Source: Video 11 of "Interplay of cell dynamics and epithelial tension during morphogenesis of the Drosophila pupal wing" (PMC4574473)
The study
The authors film the wing epithelium of living Drosophila pupae, track its cells, and combine this with a continuum mechanical model to ask how cell behaviour and tissue stress relate to wing shape.

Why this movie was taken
It compares a simplified model with a real wing carrying the dumpy ov1 mutation; Dumpy is a very large apical extracellular matrix protein. The grey signal is E-cadherin:GFP, which outlines cells at their apical junctions; each frame is a projected, stitched view of the dorsal cell layer. Magenta shading marks the hinge (proximal, left) and green shading the blade (distal, right); anterior is up. The purple and green open rectangles are the model's hinge and blade, calculated by the model and not traced from the image. Single panel, 181 frames. The paper's wing time-lapses were taken about every 5 min, starting around 16 h after puparium formation; this file has no printed clock or scale bar.

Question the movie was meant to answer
How do the shapes and sizes of hinge and blade change over time in this mutant, and how closely do the model rectangles follow them?

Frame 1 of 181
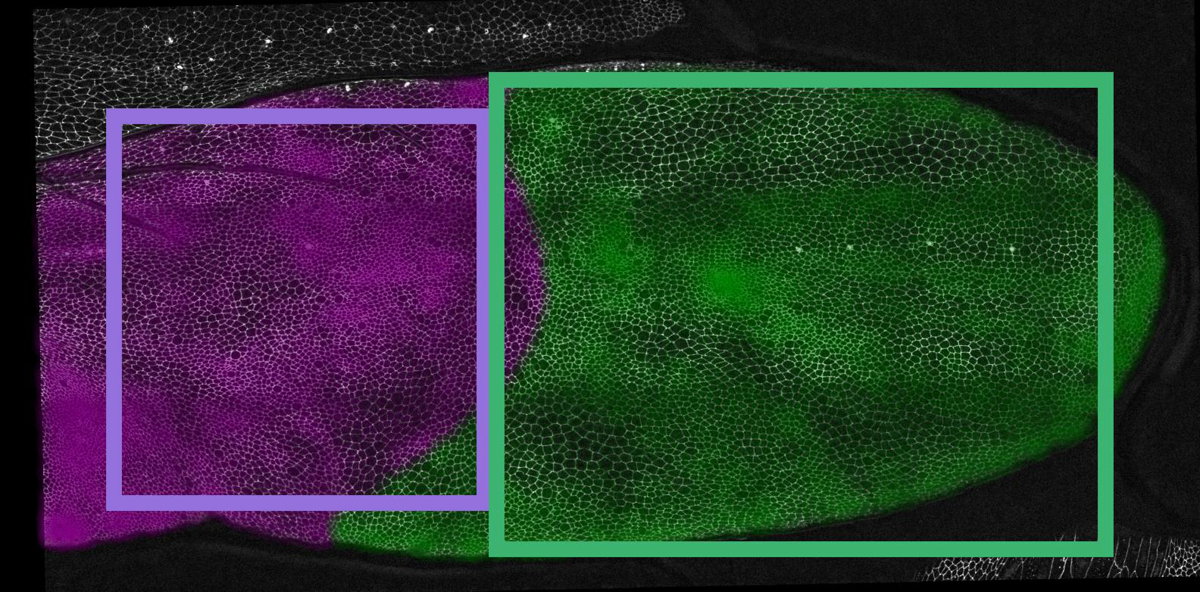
The pupal wing is a sheet of epithelial cells joined by apical E-cadherin junctions, whose outlines here show the dorsal layer divided into a proximal hinge and a distal blade. Normally, the hinge contracts from about 16 h after puparium formation and pulls on the blade, while Dumpy-containing apical matrix links the blade margin to its surroundings and counteracts that pull (PMC10843330). The resulting proximal-distal tension, with cell elongation, rearrangement and oriented division, turns it into a longer, narrower blade. The dumpy ov1 mutation weakens the anchorage, so the experiment asks what hinge contraction does to a blade that is poorly held, and whether a two-part mechanical model can predict it.

The wing is still in an early state, although it is already about 17.6 h old by the clock on the study's other videos of this same wing, so the very start of hinge contraction is not shown. The hinge is broad and almost as wide as the blade, and the blade ends in a smooth, rounded tip, with no visible sign of distal retraction. Most hinge cells are compact polygons without a strong common elongation, so large-scale shear has probably not yet built up there. Cell apical area varies regionally, with patches of larger and smaller cells. The spots in a row along the mid-blade are probably sensory organs on a future vein. The model rectangles give only starting dimensions; they cannot reproduce the curved outlines.

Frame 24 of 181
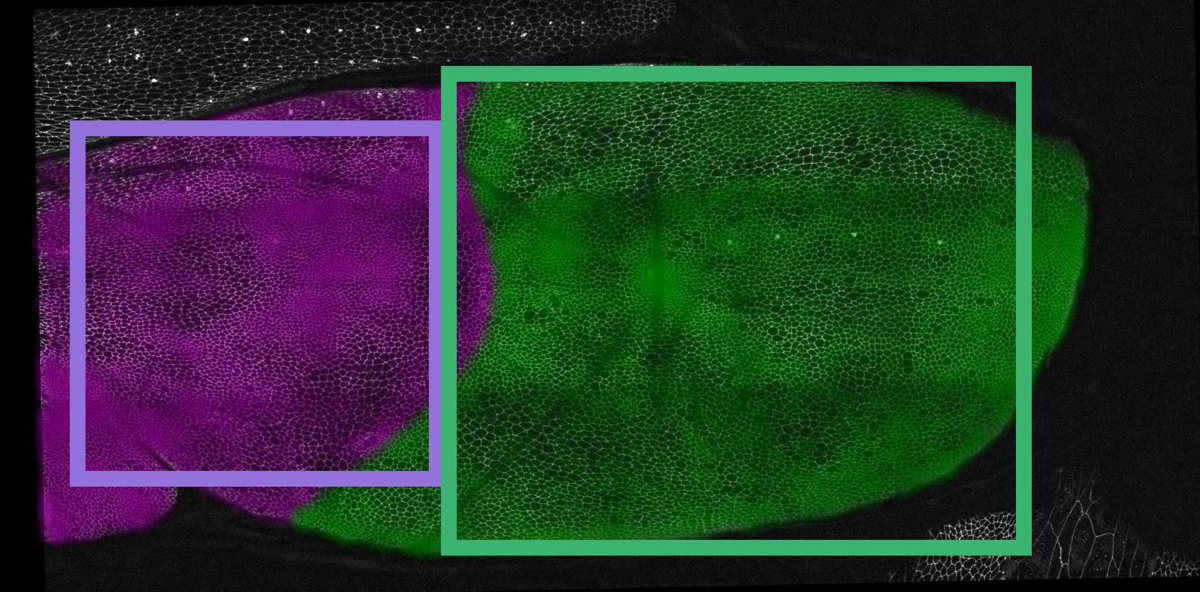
The hinge is drawing the blade proximally, and the weakly anchored distal margin is yielding. The tip and the row of mid-blade sensory organs travel proximally by similar distances, while the hinge-blade border moves only about 70% as far, so the blade has shortened as well as shifted; along the organ row the shortening lies mainly between border and organs. The neighbouring anterior tissue, probably a leg, also moves proximally, about 40% as far as the blade. Shadows cast by the overlying cuticle stay fixed, so this is separate tissue movement and not stage drift.

The distal margin retracts fairly steadily and flattens into a blunter end. Anterior-distal tissue moves less than posterior-distal tissue and the blade broadens by roughly a tenth near its tip, probably because attachment is lost unevenly along the margin. The hinge compacts along both axes by about 7%, and its posterior notch deepens. In the blade, the large-celled patches give way to a finer, more even junctional mesh, densest near the tip, and enlarged, rounded cells come and go. The study's map of division-driven shear for this same wing is strong at this age, so division probably contributes, alongside relaxation of poorly resisted tissue.

The model captures the proximal shift, the narrower hinge and a shorter blade of nearly constant width, but not the blunting.

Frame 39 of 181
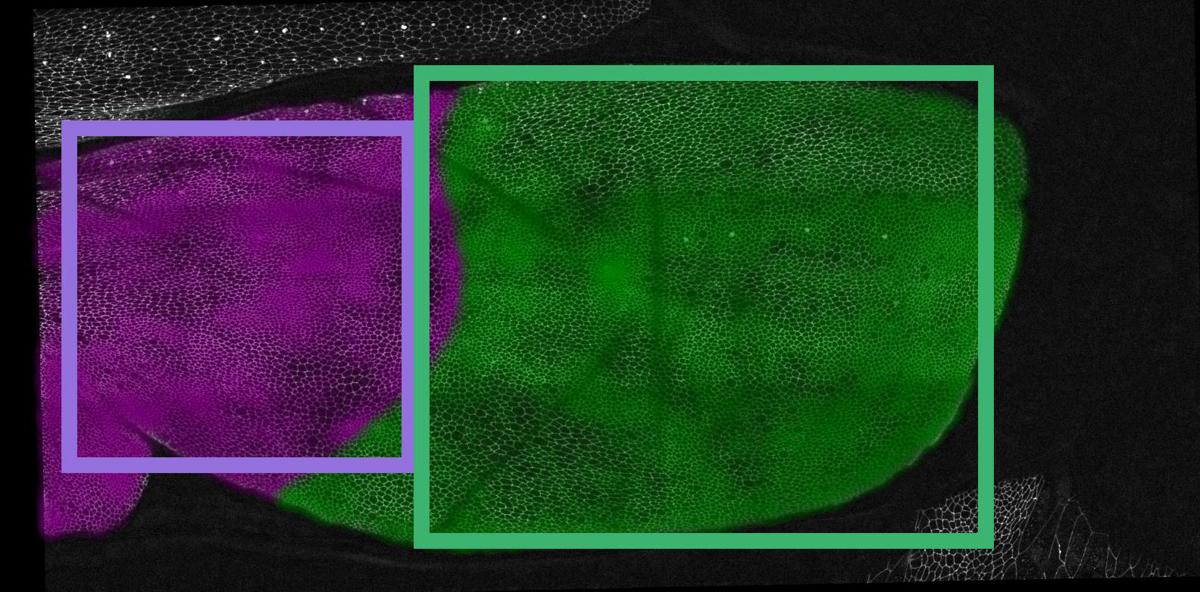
The hinge keeps drawing tissue proximally, and the blade now shortens along its length as well as sliding. Proximal displacement rises from the hinge-blade border through the sensory organs to the tip, and the organ row shortens by about 6%. Compaction has therefore reached the distal blade. The neighbouring anterior tissue again shifts proximally, but the shadows of the overlying cuticle and the abdominal epithelium beyond the posterior-distal margin stay almost still, so drift does not add to the movement.

The distal margin retracts throughout, slightly faster in the second half, with no sudden detachment. That fits weak, yielding anchorage, although matrix attachments are not visible. Distal blade cells form a finer, more even mesh as larger-celled patches shrink. Apical contraction and divisions could both contribute; outlines alone cannot separate them. The blade broadens by about 5% near its tip while its proximal part keeps its width, so the end becomes squarer; shortening outweighs this and the projected area falls by about 5%.

The hinge narrows further as its posterior notch moves inward. The model captures these directions but shortens its blade less, so the real tip closes on the model's distal edge.

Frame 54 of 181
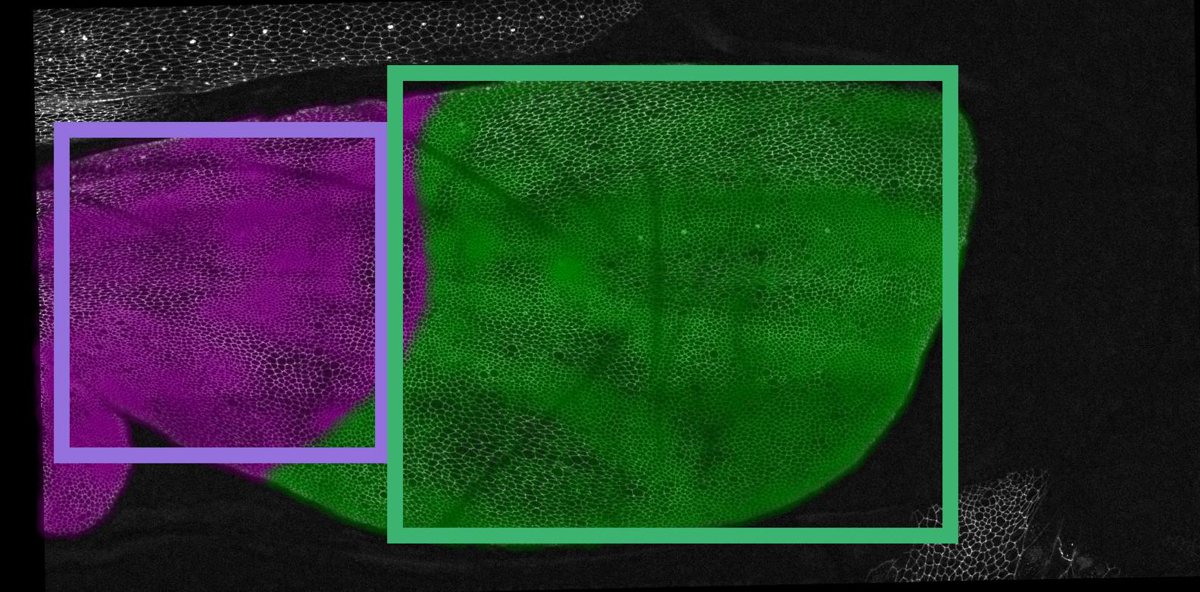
The hinge keeps pulling the blade proximally, and the weak distal attachment still yields at a steady pace with no arrest or abrupt release. The hinge-blade border shifts less than the sensory organs, and the organ row compacts again, so the blade continues to shorten. The yielding is uneven: the margin's anterior distal corner moves less than the most distal organ, while the central and posterior-distal margin moves farther. The rounded end thus becomes oblique, probably because residual matrix anchorage is stronger at that corner, though regional differences in tissue tension could do the same.

In the distal blade, scattered enlarged, rounded apical outlines appear and later thin out, leaving a finer mesh. Pupal wing cells round up and expand apically in mitosis, so some were probably dividing, but no daughter pairs can be confirmed.

The hinge narrows further and its posterior notch deepens. The model again follows these directions but shortens less, so the real tip keeps closing on its distal edge.

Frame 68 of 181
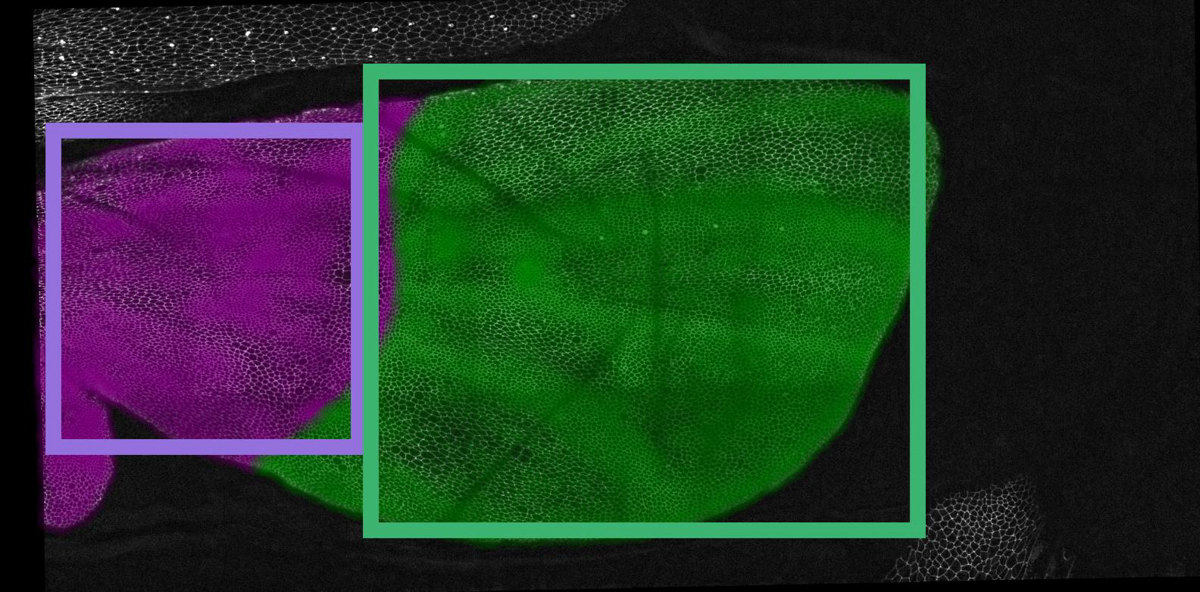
The hinge keeps reeling in the blade, which now mostly slides and shortens only slightly. The hinge-blade border has nearly caught up, moving proximally almost as far as the tip. The sensory organs move somewhat farther and draw a little closer together. The anterior distal corner still lags behind the most distal organ and well behind the posterior-distal margin, supporting residual anchorage there. The neighbouring anterior tissue moves more than half as far as the blade, but the cuticle's fixed shadows rule out drift, so this is its own movement.

Along the posterior-distal margin, a small step forms early in the interval, lasts for several frames, then smooths into an oblique edge. Probably one patch of attachment yielded before its neighbours, although the matrix itself is not visible.

Enlarged, rounded cells are scattered through the distal blade early on but scarcer by the end, as the mesh becomes finer and more even. Divisions are probably tapering off: the wing is now about 24 h old, and the study's division map for this same wing also fades at this age. Apical contraction could refine the mesh too.

The model follows the shift and slight shortening, but its rectangle cannot represent the oblique tip.

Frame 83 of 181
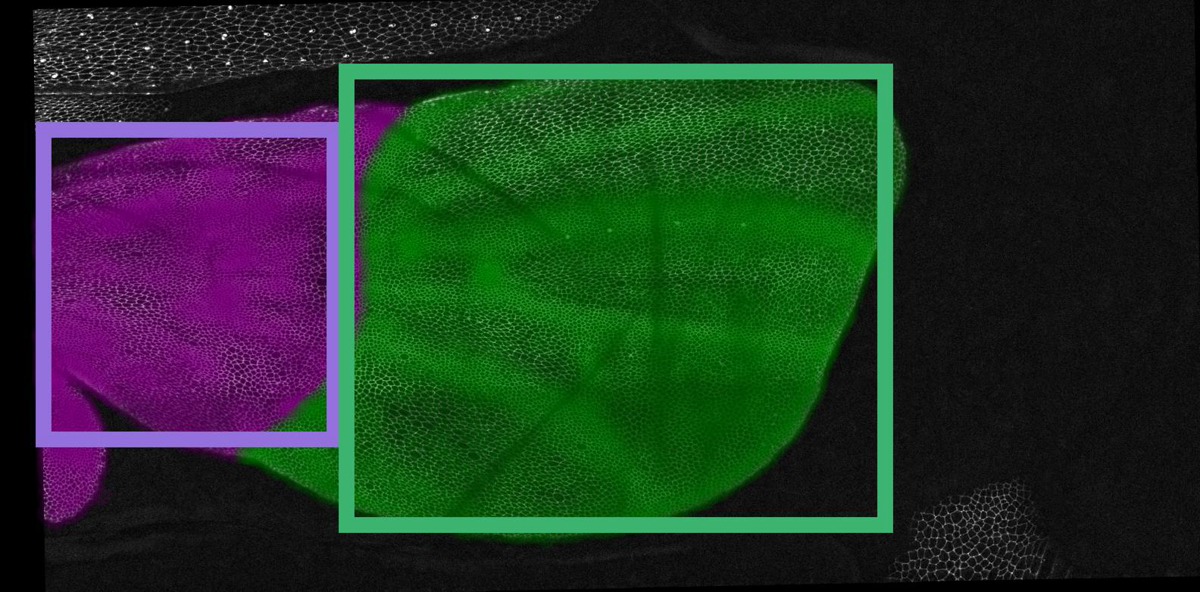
The hinge continues to draw the blade proximally at a nearly even pace, and the blade follows mostly as a unit along its length. The hinge-blade border moves almost as far as the sensory organs, whose row compacts only slightly. Across its width the blade now changes more: tissue draws together by nearly 3% along the anterior-posterior axis, visible as narrowing of the proximal blade while the distal end keeps its width. Because the abdominal epithelium beyond the posterior-distal margin stays almost still, stage drift cannot account for the retraction. The smaller proximal shift of the neighbouring anterior tissue is therefore probably its own movement.

The distal margin still yields unevenly: its central and posterior-distal stretch retracts farthest, while the anterior corner lags, so the end grows more oblique. Small kinks persist or re-form along that edge, consistent with matrix attachments giving way patch by patch, although local tissue tension could also bend it.

Few enlarged, rounded cells remain in the distal blade, so division is unlikely to be driving much of the change now. The hinge shortens by about 6% and narrows by about 2%. The model's distal edge keeps pace with the anterior tip but increasingly overshoots the retracting posterior margin.

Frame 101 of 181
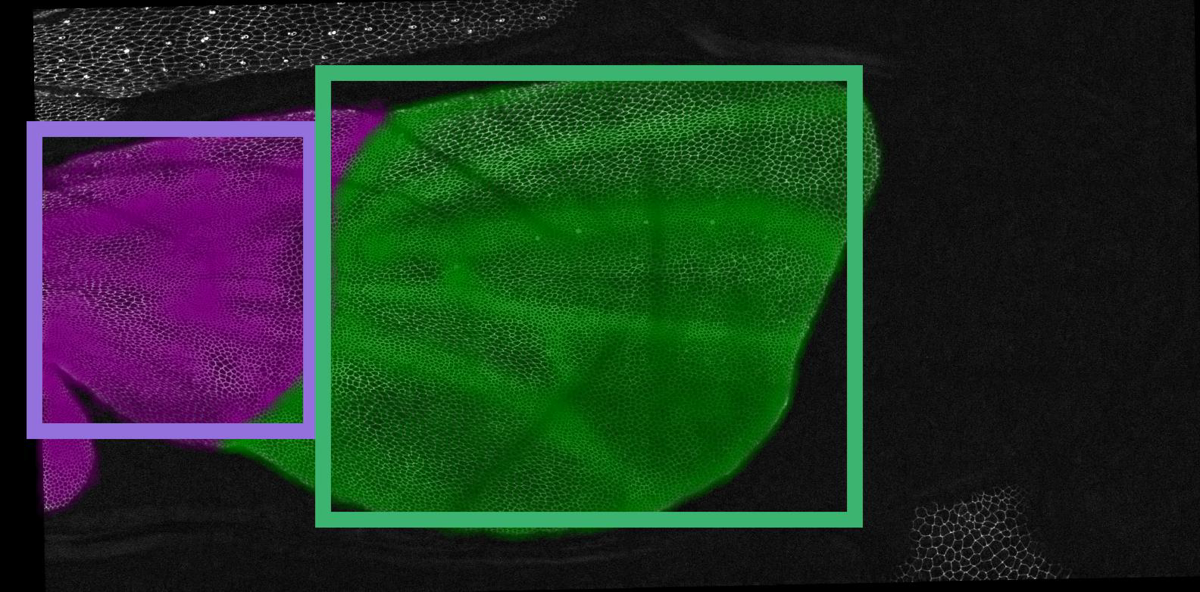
The hinge still reels in the blade, but more slowly, at roughly 70% of the previous pace, and the blade has nearly stopped compacting along its length. The sensory organs all shift by the same distance and keep their spacing. The blade still narrows across its anterior-posterior axis by about 3%, mainly in its proximal part. This late mix of narrowing with little shortening resembles, weakly, the reshaping of an anchored wing, so cells are probably rearranging and not merely being carried.

The anterior tip retracts somewhat less than the organs and clearly less than the central margin, so it still lags and the oblique end sharpens a little. Residual anchorage or a stiffer anterior blade could explain this. The abdominal patch beyond the margin moves slightly the other way, arguing against drift.

Small kinks come and go along the posterior-distal margin; the last is a sharper corner with bright junctional signal, perhaps a local hold-up in retraction.

The hinge narrows slightly. Some of its tissue is leaving the field proximally, but the hinge cells that stay in view draw together by about 6% along its length, so contraction continues. The model matches the near-constant blade length, moves slightly farther than the anterior tip, and still overshoots the posterior-distal margin.

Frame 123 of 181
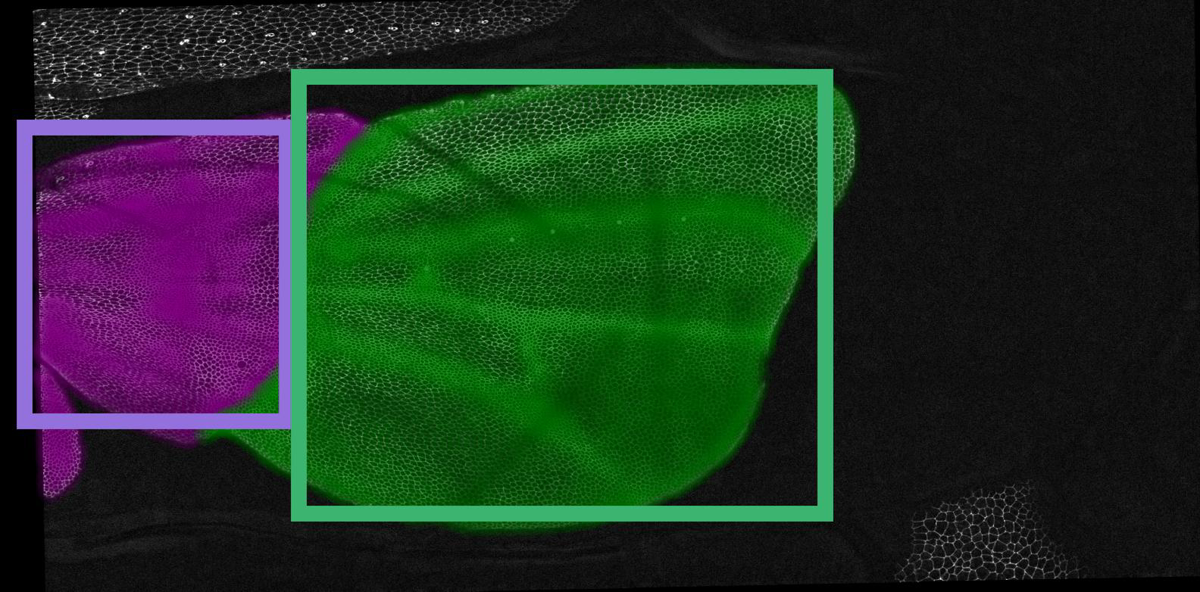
The hinge keeps drawing the blade proximally, again more slowly than before, and the blade moves nearly as a unit along its length. The sensory organs keep almost the same spacing, so little further compaction is occurring. The central margin retracts somewhat farther than the organs and the anterior tip slightly less, so the end continues to become more oblique. The proximal blade narrows by another 2-3%. The anterior neighbouring tissue now moves almost as far as the blade, but the shadows of the cuticle stay fixed and the abdominal patch shifts distally, so drift is excluded.

The bright corner on that margin disappears within a frame or two, fitting a temporary hold-up that then yielded. A small notch forms some frames later just posterior to a longitudinal vein's end, softens and re-forms as the margin retracts, perhaps where neighbouring stretches of edge are held or tensed unequally.

Inside the blade, the dense-celled vein bands stand out more sharply, including a crossvein in the posterior half, while intervein cells remain more open. Vein cells constrict apically in pupal wings, so patterning probably continues despite the abnormal shape.

The hinge compacts by roughly 8% along its length and narrows slightly, and its posterior lobe shifts anteriorly. The model follows the translation, near-constant blade length and slight narrowing, but still cannot represent the oblique end.

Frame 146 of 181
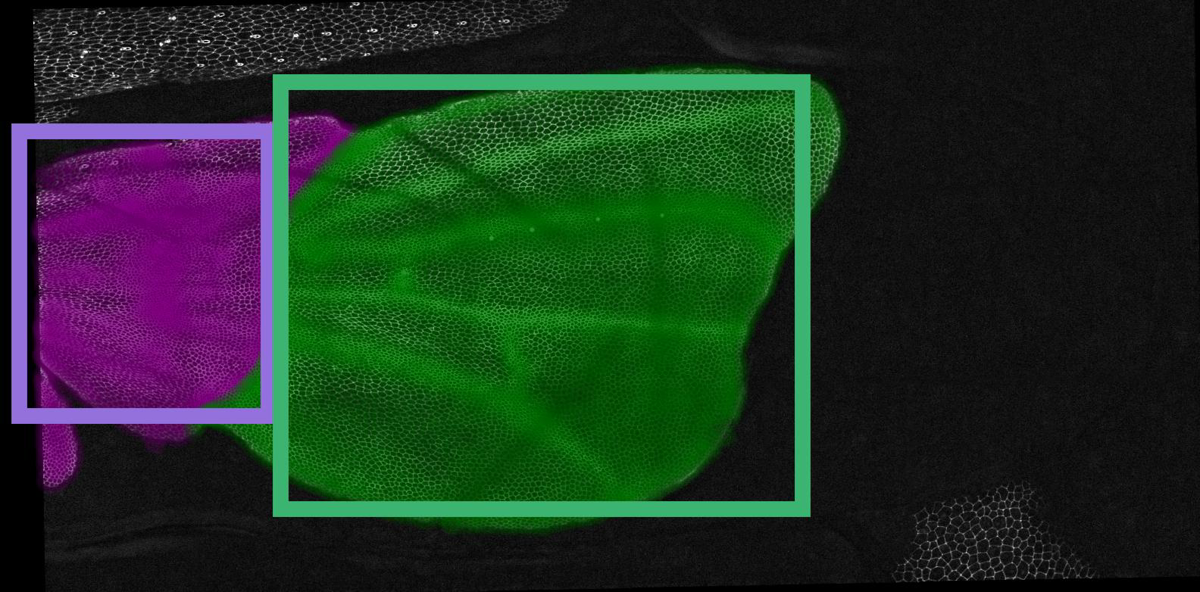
The hinge keeps drawing the blade proximally at a slow and slackening pace, but the blade does not move quite as one piece. The sensory organs and the central and posterior-distal margin move about as far as one another, and the organs keep nearly the same spacing. The anterior tip moves clearly less, so its lag is now larger relative to the rest and the distal end becomes more oblique. Stronger residual anchorage or greater local stiffness there could explain this. The neighbouring anterior tissue moves as far as the blade, but the abdominal patch moves the other way and the cuticle's shadows stay fixed, so stage drift is unlikely.

The small notch does not persist as a sharp feature: it broadens into a concavity near where a longitudinal vein meets the margin, leaving a rounded lobe posterior to it. Vein-associated tension may pull this stretch inward, or attachments may resist unevenly on either side. Adult dumpy oblique wings carry an indentation between the third and fourth longitudinal veins (PMC8520396), so this is probably how it arises. Bright junctional signal along the lobe's edge appears briefly and fades, perhaps from transient compression or tilting of marginal cells.

The model matches the overall shift, but its distal edge outpaces the anterior tip. It narrows by about 2%, as the proximal blade does, whereas the distal blade keeps its width.

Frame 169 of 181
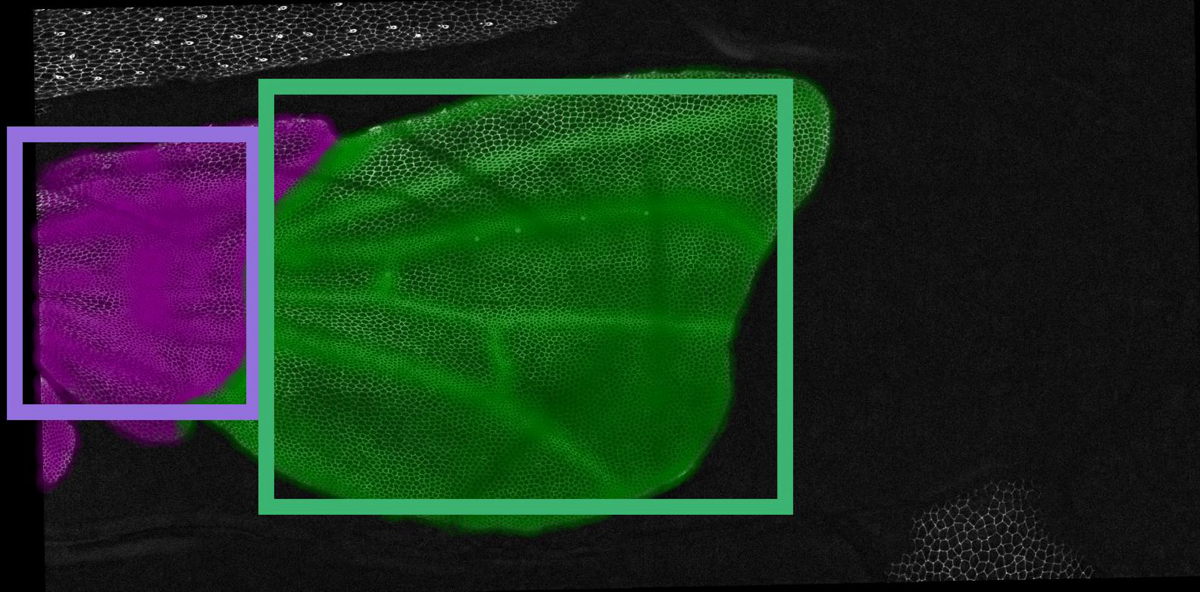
The hinge still draws the blade proximally, more slowly again, with no sign of arrest, but compaction along the blade's length has ended and may be reversing slightly. The anterior hinge-blade border and proximal vein tissue move a little farther than the sensory organs, and the tip moves least. The organ row keeps its spacing, so any lengthening is small, about 2%, and proximal. The lagging tip fits residual distal resistance, now perhaps enough for hinge pull to stretch proximal tissue slightly, although slow cell rearrangement could do the same. The anterior neighbouring tissue moves as far as the blade, but the fixed shadows of the cuticle show that the field itself is not drifting.

The concavity at the end of the longitudinal vein persists, so it is now a stable part of the shape. Kinks and bright marginal signal on the lobe posterior to it come and go, consistent with small local hold-ups or edge tilting. The veins and posterior crossvein look narrower and sharper, so vein refinement probably continues despite the misshapen blade.

The model matches the organs' shift but its distal edge still outpaces the tip. It narrows by under 2%, close to the 1-2% by which the blade tissue draws together across its width.

